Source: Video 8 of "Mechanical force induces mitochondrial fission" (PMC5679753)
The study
The authors apply mechanical stimuli to mitochondria in cultured human cells, including pressing with an atomic force microscope (AFM) tip, and test how the mitochondria respond and whether DRP1, a GTPase of the mitochondrial fission machinery, is involved.

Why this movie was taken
It is the DRP1-depleted condition of the AFM experiment, repeated with a blue matrix marker because the tip fluoresces slightly in far red. Cells are U2OS KERMIT, stably expressing mtBFP (mitochondrial matrix) and Sec61β-GFP (ER); the frames appear to show only mtBFP, in inverted grey (dark = signal). DRP1 was depleted by siRNA according to the figure legend, shRNA according to the text. Left: overview; right: magnified box. At t = 0 s a round tip (2 µm sphere) approaches, force set at 15 nN, at the red ring; a green ring marks tip retraction ("Force release"). Printed clock in seconds, from -20 in the first frame to 400 in the last; the movie probably holds more than one example, so the clock may restart. No scale bar is visible in the frames supplied.

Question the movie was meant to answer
What happens to the shape and continuity of mitochondria in DRP1-depleted cells during and after pressing with the tip?

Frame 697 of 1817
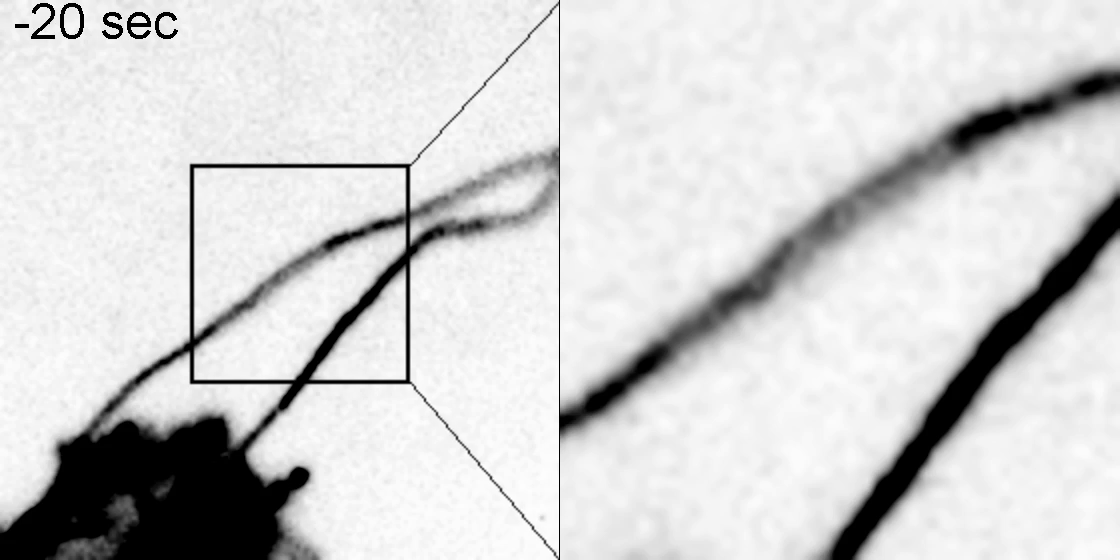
In this DRP1-depleted U2OS cell, the mitochondria are drawn into long, unbroken tubules, as expected when fusion continues with little division to oppose it. In mammalian cells generally, mitofusins and OPA1 join the outer and inner membranes, while DRP1, recruited from the cytosol by outer-membrane receptors such as Mff, assembles around tubules, often where ER has already narrowed them, and constricts them using GTP. The experiment asks whether local squeezing by the tip can lead to division when DRP1 is scarce, or whether the tubule just deforms and recovers.

No force has been applied yet, at 20 s before approach. Two tubules leave a dense mitochondrial clump, probably perinuclear, and run through otherwise empty cytoplasm without a visible gap inside the box. Beyond it they converge at their far ends, so they may be two arms of one looped mitochondrion. Such clumping with a few long extensions is common after DRP1 loss. One tubule holds so much mtBFP that the display saturates, hiding any mild unevenness; its neighbour has a paler, blurred stretch between darker ones. The pale stretch may hold less matrix or lie slightly out of focus; either way, it predates the press. Because mtBFP reports matrix only, a later gap could mean matrix displacement or constriction without membrane scission.

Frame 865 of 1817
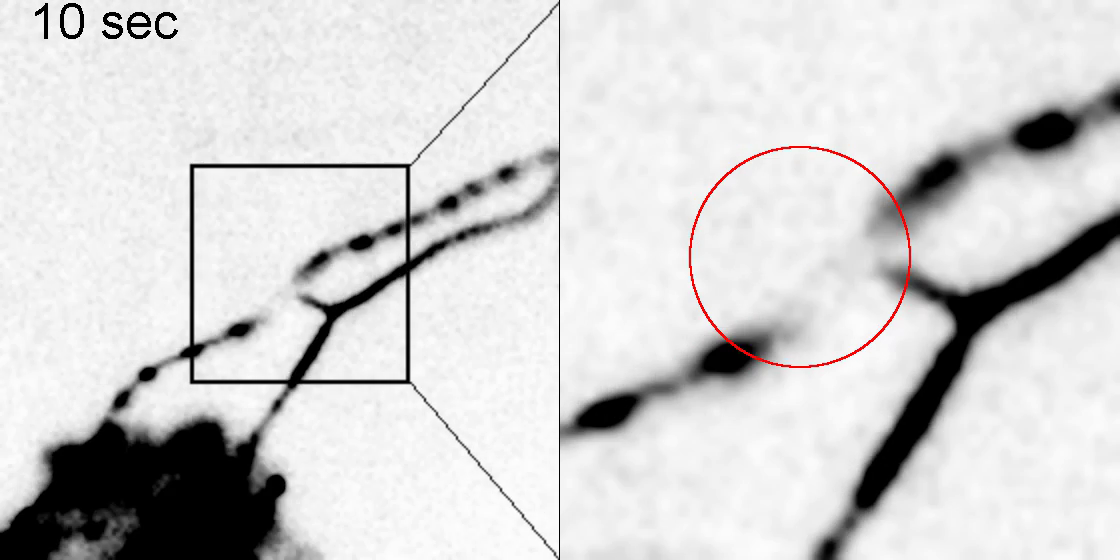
The tip is now squeezing the paler tubule, and the mitochondrion responds well beyond the contact. The tubule was still continuous at -10 s; by 0 s mtBFP had faded under the tip while the flanks stayed mostly even. By 10 s both flanks have pearled into matrix-filled swellings joined by thin necks, out beyond the box on the far side. So beading follows compression and extends along the tubule outside the ring, despite DRP1 depletion. Membrane tension or displaced matrix spreading along the tubule could drive this; a calcium- or osmosis-driven inner-membrane response is also possible. Past the box, where neither tubule is heavily saturated, the neighbour runs beside the beads and is no thicker, yet stays unbeaded. This argues against thickness as its protection and favours transmission along the pressed tubule, fading before the point where the two converge.

That neighbour has bent toward the tip and put out a short matrix-containing branch, probably drawn by cytoskeletal or ER attachments, or by a link to the pressed tubule. Scission is not established: matrix under the tip may be squeezed aside or pushed out of focus, and the necks between beads still carry faint signal.

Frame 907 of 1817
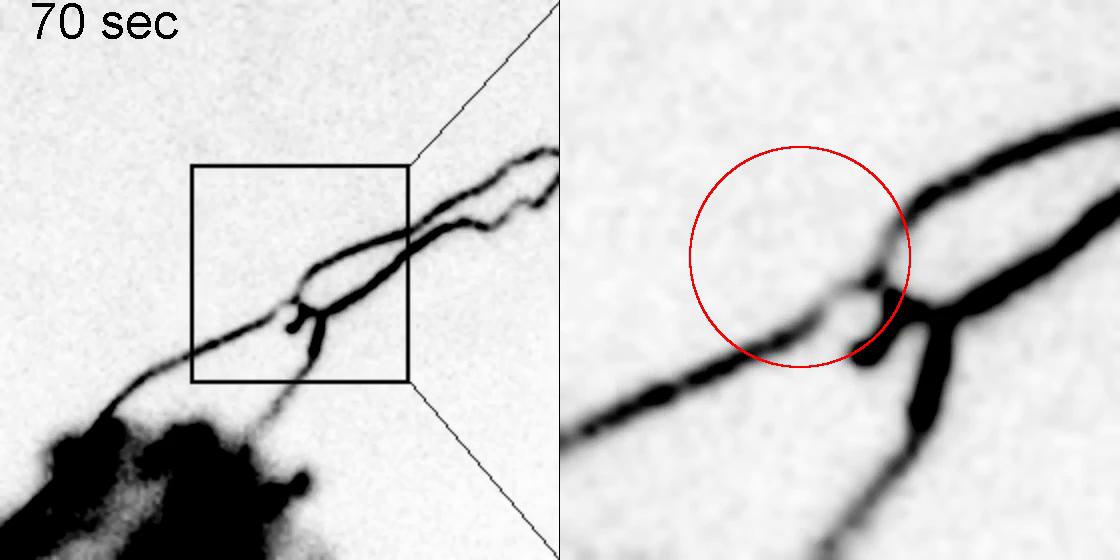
The pressed mitochondrion is recovering without dividing, although no release has been marked. Its beads smooth out between 20 and 50 s, so the pearling was a passing shape change and the narrow necks did not lead to lasting breaks. The falling membrane tension or a reversing inner-membrane response could explain this. Under the tip, the matrix gap narrows, and by 70 s pale, thin mtBFP signal bridges the flanks near the edge of the contact. Returning matrix would favour displacement over scission, though break-and-refusion cannot be excluded, and the tubule may be slipping from beneath the sphere.

The neighbour's branch meets this bridge from about 30 s, making a physical link more plausible, but overlap could look the same. At 50 s a thin process extends from the branch toward the mitochondrial clump, then shortens into a stubby hook by 70 s; motor pulling followed by elastic recoil is my guess. The neighbour's limb toward the clump has also thinned, while matrix collects near the junction, so matrix is being redistributed in both tubules.

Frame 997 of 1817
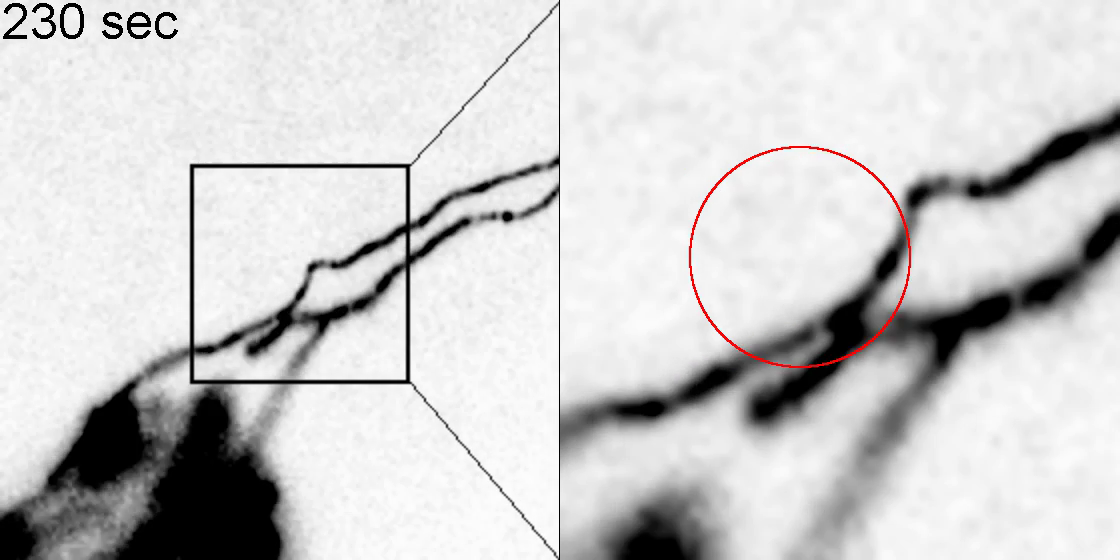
The pressed mitochondrion regains a matrix-filled path along the edge of the contact, still without a release mark or visible division. Its bridge is thin and zigzagged at 130 to 150 s, then straightens; by 200 to 230 s mtBFP along most of it nearly matches the flanks, with a paler spot left at the bend. This strengthens the case for displaced matrix returning through a surviving tubule, or one slipping aside, though rejoining remains possible.

The junction with the neighbour is far more dynamic. The branch shoots toward the clump at 80 s and is a hook again by 90 s; its link to the neighbour pales briefly at 100 s and fills by 110 s. From 160 s the branch extends once more, reaching the mitochondrial clump between 170 and 200 s and retracting to a stub by 230 s. As it goes, the thick neighbour pearls: still broad and full at 150 s, by 170 s it has a round swelling beside the junction with paler stretches around it, and it is slender by 190 s. Thick tubules can therefore pearl here too, within about 20 s and away from the tip. Matrix probably flows into the branch, and motor pulling could also tension the neighbour; blur at 180 s exaggerates the fading. The neighbour stays uneven, with a pale link at the junction, but scission is not shown.

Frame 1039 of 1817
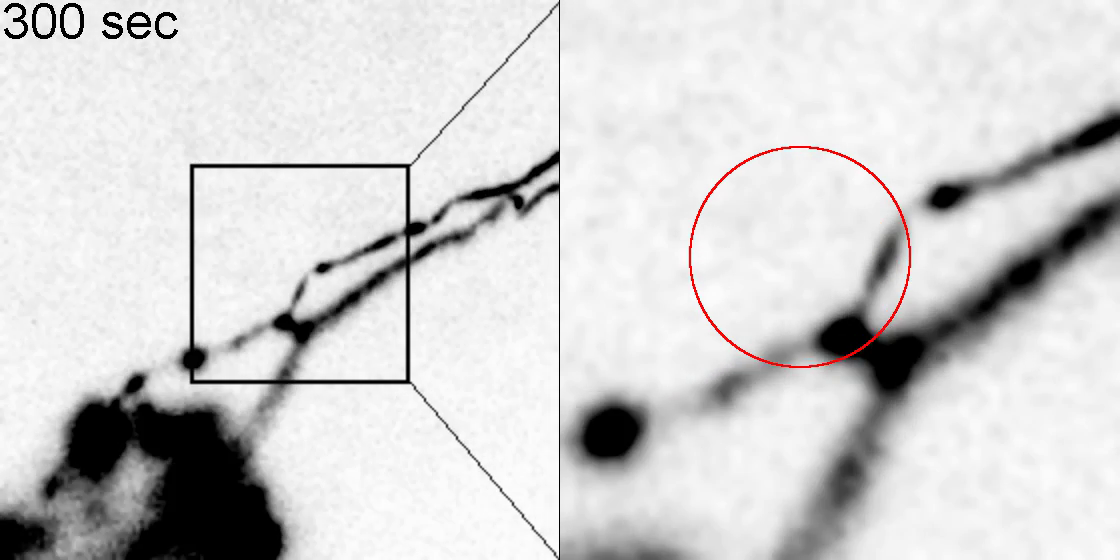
The pressed mitochondrion pearls again, far more strongly than after first contact, with the force still unreleased. A milder bout at 250 s, with a pale neck by the junction, had smoothed out by 260 to 270 s. Between 290 and 300 s, matrix gathers into a large sphere toward the clump and swellings at the junction and on the far flank, leaving faint strands between them. Its earlier recovery was therefore not final. At the edge of the contact, the bridge and far flank are separated by a gap with almost no mtBFP. Scission is possible, but an extremely narrowed tubule emptied of matrix would look alike.

The neighbour shares the first bout but not the second. At 250 s its matrix collects in a large swelling beside the junction and pales farther out, so both tubules pearl together while the branch is attached to the clump; at 300 s it is refilled and even beside the pressed tubule's spheres. The branch reaches the clump again by 240 s, comes free by 270 s and is gone by 290 s as the junction swells, probably because it recoiled and returned its matrix there. The 250 s bout might reflect tension from the attached branch. The abrupt pearling at 300 s comes after the branch has gone, so the reshaping clump or an inner-membrane contraction may be as likely a trigger as the tip.

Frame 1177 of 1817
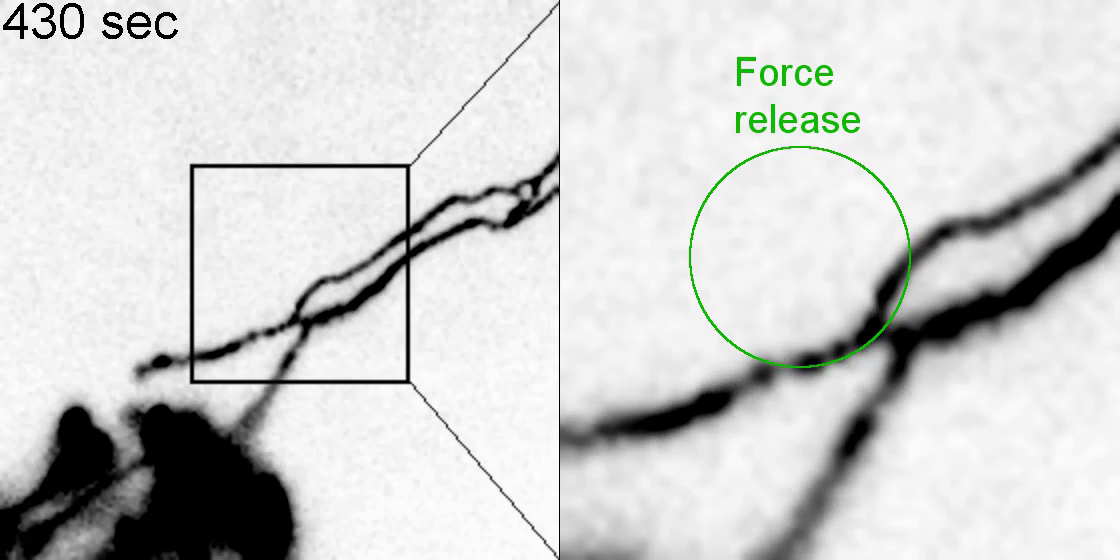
The pressed mitochondrion recovers from its second pearling and keeps a matrix path past the contact after the force is lifted. Its large spheres have already spread out at 310 s, and by 330 s it is a slender tubule, with mtBFP at the almost empty gap by the contact edge back to its level before the bout. Return within 30 s favours a narrowed tubule that survived, with rapid re-fusion still possible. That spot stays pale through 380 s and fills at 390 s, the first frame marked as released, so lifting the tip may have let it widen. The bend there is already rounding by 380 s and relaxes further afterwards, so retraction alone does not explain its shape. A pale kink on the far flank at 390 s also fills by 430 s.

The end beside the clump behaves differently: the tubule still reaches the clump at 330 s, barely meets it at 340 s and ends freely from 350 s onward. This could be division away from the tip, perhaps using residual DRP1, or merely separation of touching mitochondria. Losing that anchor may have lowered tension. The neighbour refills and thickens, and its junction persists, although fusion and close contact remain indistinguishable. Farther out, a hook from the neighbour meets the pressed tubule by 320 s, and by 370 s short bridges join the two like rungs, a second place where matrix or tension might pass between them.

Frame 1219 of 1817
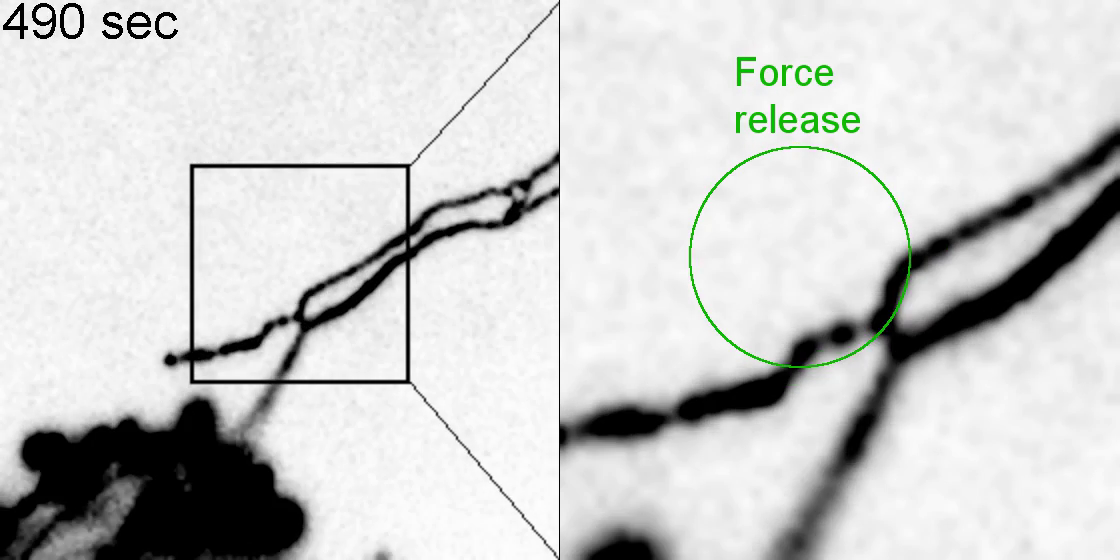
The pressed mitochondrion goes on changing shape after the tip is lifted, so its movement no longer needs applied force. Its free end beside the clump draws back steadily toward the junction, by roughly a third of the ring's width in a minute, probably through elastic recoil or motor pulling. From 460 s the thin stretch near the junction jogs sideways into the former contact site, as a slack tubule might when it buckles. A small matrix bead forms there between pale necks and persists to 490 s. The necks still carry faint mtBFP, so matrix continuity is tenuous there but division is not shown.

The neighbour's limb toward the clump bows at 450 s, pales at 460 s and then straightens and refills, while its thick part becomes smoother. At 460 and 490 s a paler seam seems to separate the two organelles' matrices at the junction, favouring contact over full fusion. The clump meanwhile draws up into rounded lobes, away from the free end, so cellular remodelling may be moving these tubules too.

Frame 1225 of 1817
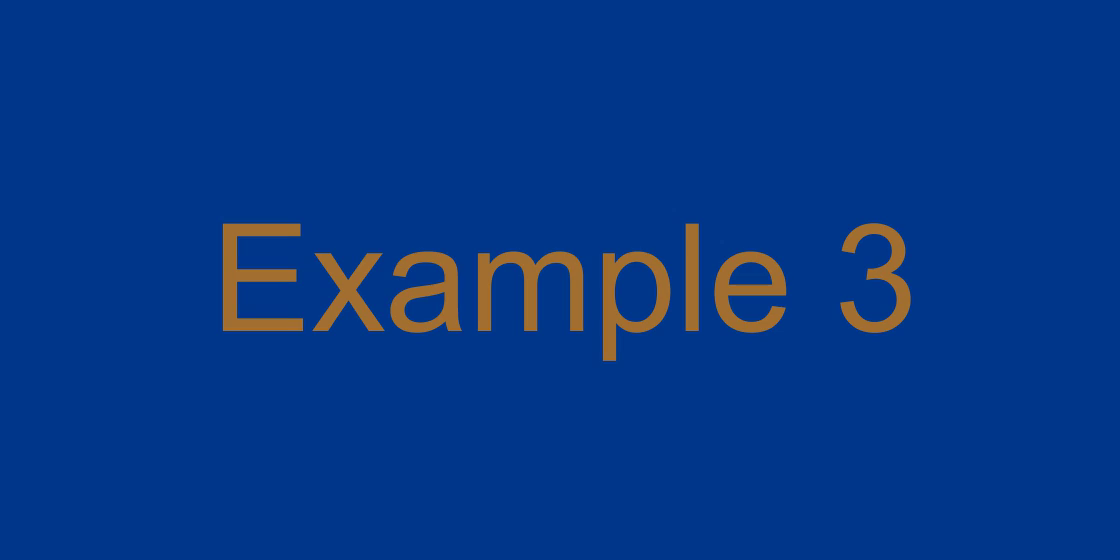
The pressed mitochondrion ends this example with an apparently continuous matrix path past the former contact. By 500 s, its small bead has merged into a slender tubule and mtBFP has refilled the pale necks beside it, while the sideways jog is straightening. Refilling within 10 s suggests that the necks were passing constrictions in a surviving tubule, with matrix flowing back as tension or curvature eased; very rapid re-fusion is less likely but not excluded. The end beside the clump stays free, so possible division there, away from the tip, remains unresolved. The pale seam at the junction is no longer clear, which weakens my earlier argument for contact over fusion, as overlap could hide it.

In this example, then, pressing repeatedly deformed the mitochondrion but left no lasting break at the contact. The title card now introduces a third example, so whatever follows should be read as a separate test.

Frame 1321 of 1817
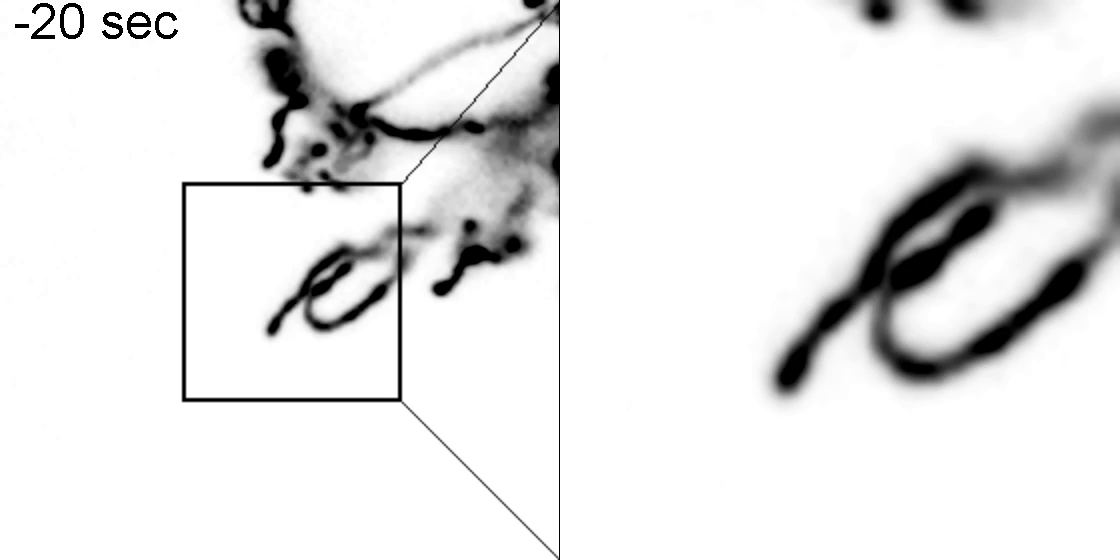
A separate DRP1-depleted example begins here, 20 s before the tip approaches, so the mitochondria are at rest. A few tubules reach from the thicker mass of mitochondria into otherwise mitochondria-free cytoplasm, where one limb ends freely, another forms a short stub and a third curls back in a hook. They meet at one point, but mtBFP cannot tell a fused branch point from tubules crossing or touching. This matters because matrix and membrane tension could spread between limbs only if they are joined.

The limbs are already uneven: the stub has two swellings with a waist between them, the free limb narrows between thicker segments, and the hook is thin and pale beside the junction. Mild beading therefore predates force, and only stronger or new pearling should be credited to pressing. Both limbs leading toward the cell body blur, probably as they rise out of focus. Small round mitochondria near the mass could be fragments from incomplete depletion, or tubules seen end-on.

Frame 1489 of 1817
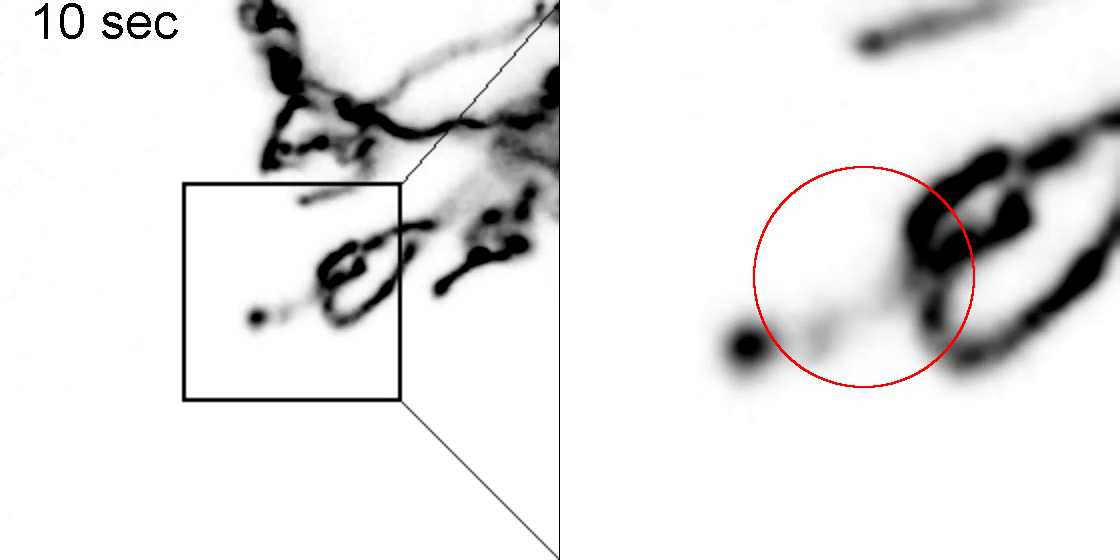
The free limb responds to the tip within one 10 s interval, losing nearly all matrix signal beneath the contact. It is still continuous at -10 s, but by 0 s only a faint trail and smudge of mtBFP cross the gap marked by the authors' arrowhead. The limb's end has rounded into a compact bead just outside the ring, while the junction is displaced to the opposite side of the contact, as if matrix, and perhaps whole tubules, were squeezed both ways. By 10 s the smudge is paler still. A collapsed membrane tube could still link the bead, so scission is unproven.

The other limbs deform too: the stub broadens, the hook gains a small bead between pale necks, and a neck sharpens where the thick limb bends toward the cell body. These changes exceed the resting beading and suggest tension or matrix spreading through joined limbs, though direct compression could affect those at the ring's edge. The limb toward the cell body also looks sharper, perhaps because pressing moved it into focus.

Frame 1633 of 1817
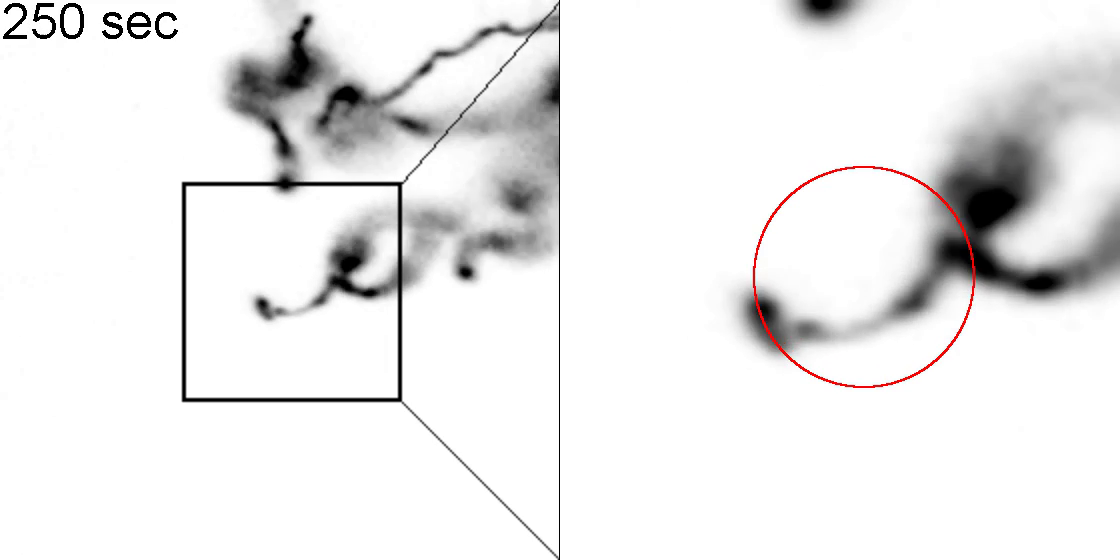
The pressed limb keeps a matrix-containing connection to its end while the ring still shows no release. Up to 90 s, only a faint, broken trail of mtBFP reaches the compact bead, although a tapered extension begins to reach out from the junction. A thin thread starts to resolve at 100 s and joins the two by 110 s. It persists through 250 s, when its junction end has thickened and the bead has stretched into a short rod, but its middle is hardly fuller than at 110 s. This argues for a narrowed tubule that survived and holds little matrix while pressed, though re-fusion remains possible.

The thread appears just as the focal plane shifts and the limbs toward the cell body blur, so it may have been pressed below focus earlier, and my earlier "nearly all matrix signal" lost probably overstated the displacement.

Between 10 and 90 s the junction limbs also rearrange into swellings and necks while largely keeping their matrix, consistent with tension spreading without lasting breaks. Later blur prevents following them.

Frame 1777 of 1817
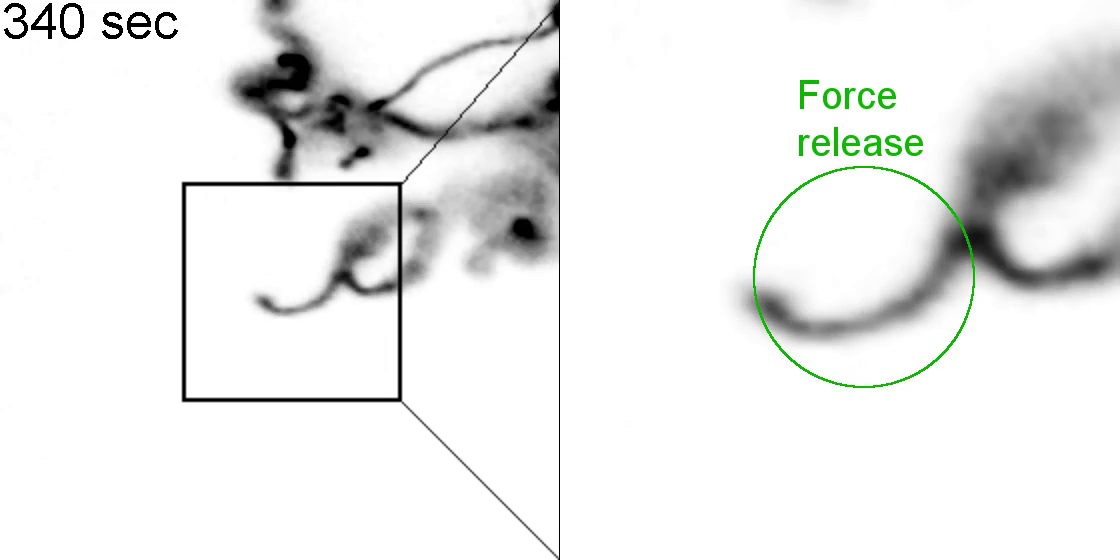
The pressed limb regains an even, matrix-filled tubule from junction to tip, so this example too ends without a lasting break at the contact. Recovery is abrupt rather than gradual: the middle of the thread is still pale at 290 s, roughly doubles its mtBFP signal by 300 s, one frame before release is marked at 310 s, and is smoothly curved by 340 s.

Matrix proteins in other mitochondria diffuse over micrometres in seconds, so the long pallor probably reflected a narrow tubule holding little matrix, and the fast filling its widening as compression or membrane tension eased. The distal rod slims and pales as the middle fills, and the limb beyond the junction thins by 340 s, consistent with matrix evening out through a shared lumen. Retraction may have begun before its mark, but the timing cannot show this. The swelling beside the junction fades into blur, so defocus may explain its loss.

